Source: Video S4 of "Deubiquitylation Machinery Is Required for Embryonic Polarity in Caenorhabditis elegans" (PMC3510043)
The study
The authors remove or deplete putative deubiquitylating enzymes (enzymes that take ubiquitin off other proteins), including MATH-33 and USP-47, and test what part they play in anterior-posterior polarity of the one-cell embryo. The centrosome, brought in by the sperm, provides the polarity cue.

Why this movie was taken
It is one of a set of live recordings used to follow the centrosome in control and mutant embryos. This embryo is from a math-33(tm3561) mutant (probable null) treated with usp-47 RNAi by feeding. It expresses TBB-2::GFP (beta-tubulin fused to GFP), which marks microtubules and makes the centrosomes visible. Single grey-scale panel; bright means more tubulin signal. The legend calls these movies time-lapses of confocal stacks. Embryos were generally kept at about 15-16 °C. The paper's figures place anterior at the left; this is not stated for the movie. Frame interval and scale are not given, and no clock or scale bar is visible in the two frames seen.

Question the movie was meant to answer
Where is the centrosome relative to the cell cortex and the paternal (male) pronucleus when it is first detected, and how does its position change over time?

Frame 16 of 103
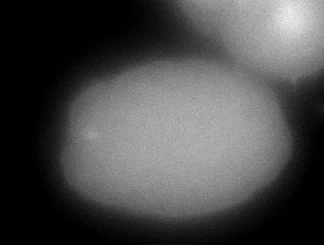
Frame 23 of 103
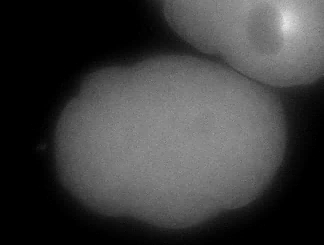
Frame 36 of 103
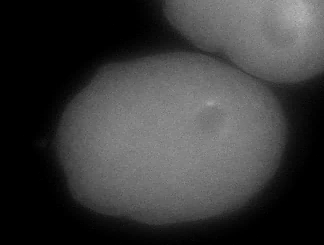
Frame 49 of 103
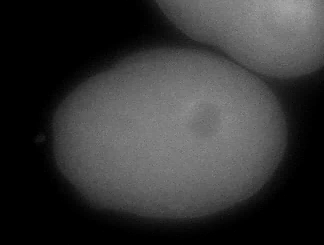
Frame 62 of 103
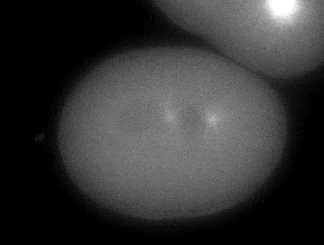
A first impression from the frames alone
Centrosome matures and separates deep in the cytoplasm without visible cortical contact, while ruffling still subsides. Frames: the first clear TBB-2::GFP focus sits on the pronuclear rim, about a fifth of the embryo length from the nearest visible cortex. A faint focus at the same site in frames 1-3 suggests it was deep from the start. Neither daughter centrosome approaches visible cortex, yet posterior denting falls from about frame 29 and no deep pseudocleavage furrow forms. Established: the centrosome normally lies close to posterior cortex when polarity starts. Inference: the cue acted weakly at a distance, acted through cortex above or below the plane, or posterior relaxation was independent of the centrosome. A deep position could reflect failed cortical anchoring of the sperm contents or an unusual entry site.

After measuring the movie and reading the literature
Polarity-setting centrosome starts deep inside the mutant egg
In one mutant worm embryo the centrosome is first clearly seen on the sperm nucleus about a fifth of an embryo length from the visible cell edge and then moves further in while the surface calms down, which is the defect the source paper reports and illustrates, apparently with this same embryo.

Two limits come first: one embryo and one plane per frame, with no myosin or PAR marker. Three-dimensional distance and the cause of surface changes are untested.

In a normal worm zygote the sperm centrosome lies against the future posterior cortex when polarity starts. In this math-33; usp-47(RNAi) embryo it does not, at least in the plane. A sustained tubulin focus appears on the sperm pronucleus at frame 29, and in 15 of 15 frames to 43 it is 20-24% of embryo length from the nearest edge. By frames 50-62 the foci are deeper, with the brightest at 30-33%. Of three other tubulin movies none is deep: wild type S3 2-3%, same-genotype S5 6-11%, suppressed S6 at the edge by eye. Thus 1 of 2 double-loss movies shows it.

The faint focus in frames 1-3 peaks at one site in 3 of 3 frames, but false maxima reach similar size and it lies about 20 pixels from the later focus. That it is the same centrosome is not shown.

No furrow persists: mid dents after frame 28 stay at 0.4-0.7%, against up to 4.7% in S3 and 7.1% in S5. The surface does smooth. Across nine analysis settings both ends fall in 9 of 9; the posterior steps at frames 27-33 and the anterior at 31-47, tied in 3 and posterior first in 6. The reader's timing stands within error, but the change is not confined to the posterior. A general loss of contractility and a weak posterior cue both remain possible.

Contact with the upper or lower cortex is unlikely after frame 29, because the authors refocused and discarded such centrosomes. Brief earlier contact is not excluded.

The source paper already reports this. S4 is its cited example of the attached class, 18 of 31 embryos, mean 6.4 um from cortex, and the bottom row of Fig 5A appears to be this embryo (by eye). Fig 5B-C ties distance to absent pseudocleavage, Fig 7C shows suppression by rpn-10, and Fig 1C shows the smooth furrowless phenotype. PAR-6 clearing and PAR-2 domains are reduced but PAR-2 is still weakly recruited, and the Discussion proposes signalling at a distance. A review describes the same idea from 2012 work that I could not open.

Only the order of smoothing in one partly hidden outline is unplotted, and it depends on analysis settings. The finding is real in its main part and ordinary for this paper.

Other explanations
1) Upper or lower cortex contact: about 7% from frame 29; about 20% for a brief contact before frame 18. For: one plane per frame; in S5 the centrosome shows only after a focus change. Against: Methods say refocusing at least every 50 s, and near-top or near-bottom centrosomes discarded.
2) Cue acting at a distance: about 35% as cause of the posterior smoothing. For: posterior tends to lead (6 of 9); all live double-loss embryos shown, 3 class I plus 5 class II, recruit weak PAR-2 (Fig 2C); Discussion favours early signalling at a distance; Bienkowska and Cowan 2012 as cited in PMC7848089. Against: no persistent furrow, anterior also smooths, 3 of 9 ties.
3) Centrosome-independent polarisation as in PMC6417861: about 10%. For: both ends smooth. Against: centrosomes present; no PAR-2 marker to test it.
4) Unusual sperm entry site: about 15% as contributor; entry not filmed.
5) Late detection of a centrosome that had left the cortex: about 10%. For: bleaching and weak tag. Against: pronucleus deep from frame 18-21.

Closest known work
Nearest: PMC3510043 (source, opened): same class, same measurement, same interpretation, apparently the same embryo; nothing substantive is left as new. PMC7848089 (review, opened at passages): distant centrosomes can break symmetry, distance correlates with delay in gamma-tubulin depletion; pam-1 mispositioning disrupts polarity; different genotypes. Bienkowska and Cowan 2012 itself was not found or opened. PMC6417861 (opened at passages): centrosome-independent polarity; differs in Aurora A depletion or no centrosomes. PMC6584329: abstract only.

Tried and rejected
Against my first draft: I had dated smoothing to about frame 33 at both ends and corrected the reader's frame 29. The 9-setting test puts the posterior at 27-33, so the reader's date stands within error; an earlier mask-based measure also had posterior first, about frame 28-30. Posterior-only smoothing is rejected (anterior falls in 9 of 9). The first convex-hull dent measure failed because the neighbour merged into the outline. The roughness measure is not a clean polarity control: in S3 and S5 furrows raise it within the arcs, so it gives no wild-type smoothing time. The S3 spot search jumps in weak frames; only foci of 6 s.d. or more near the edge are quoted. S6 judged by eye.

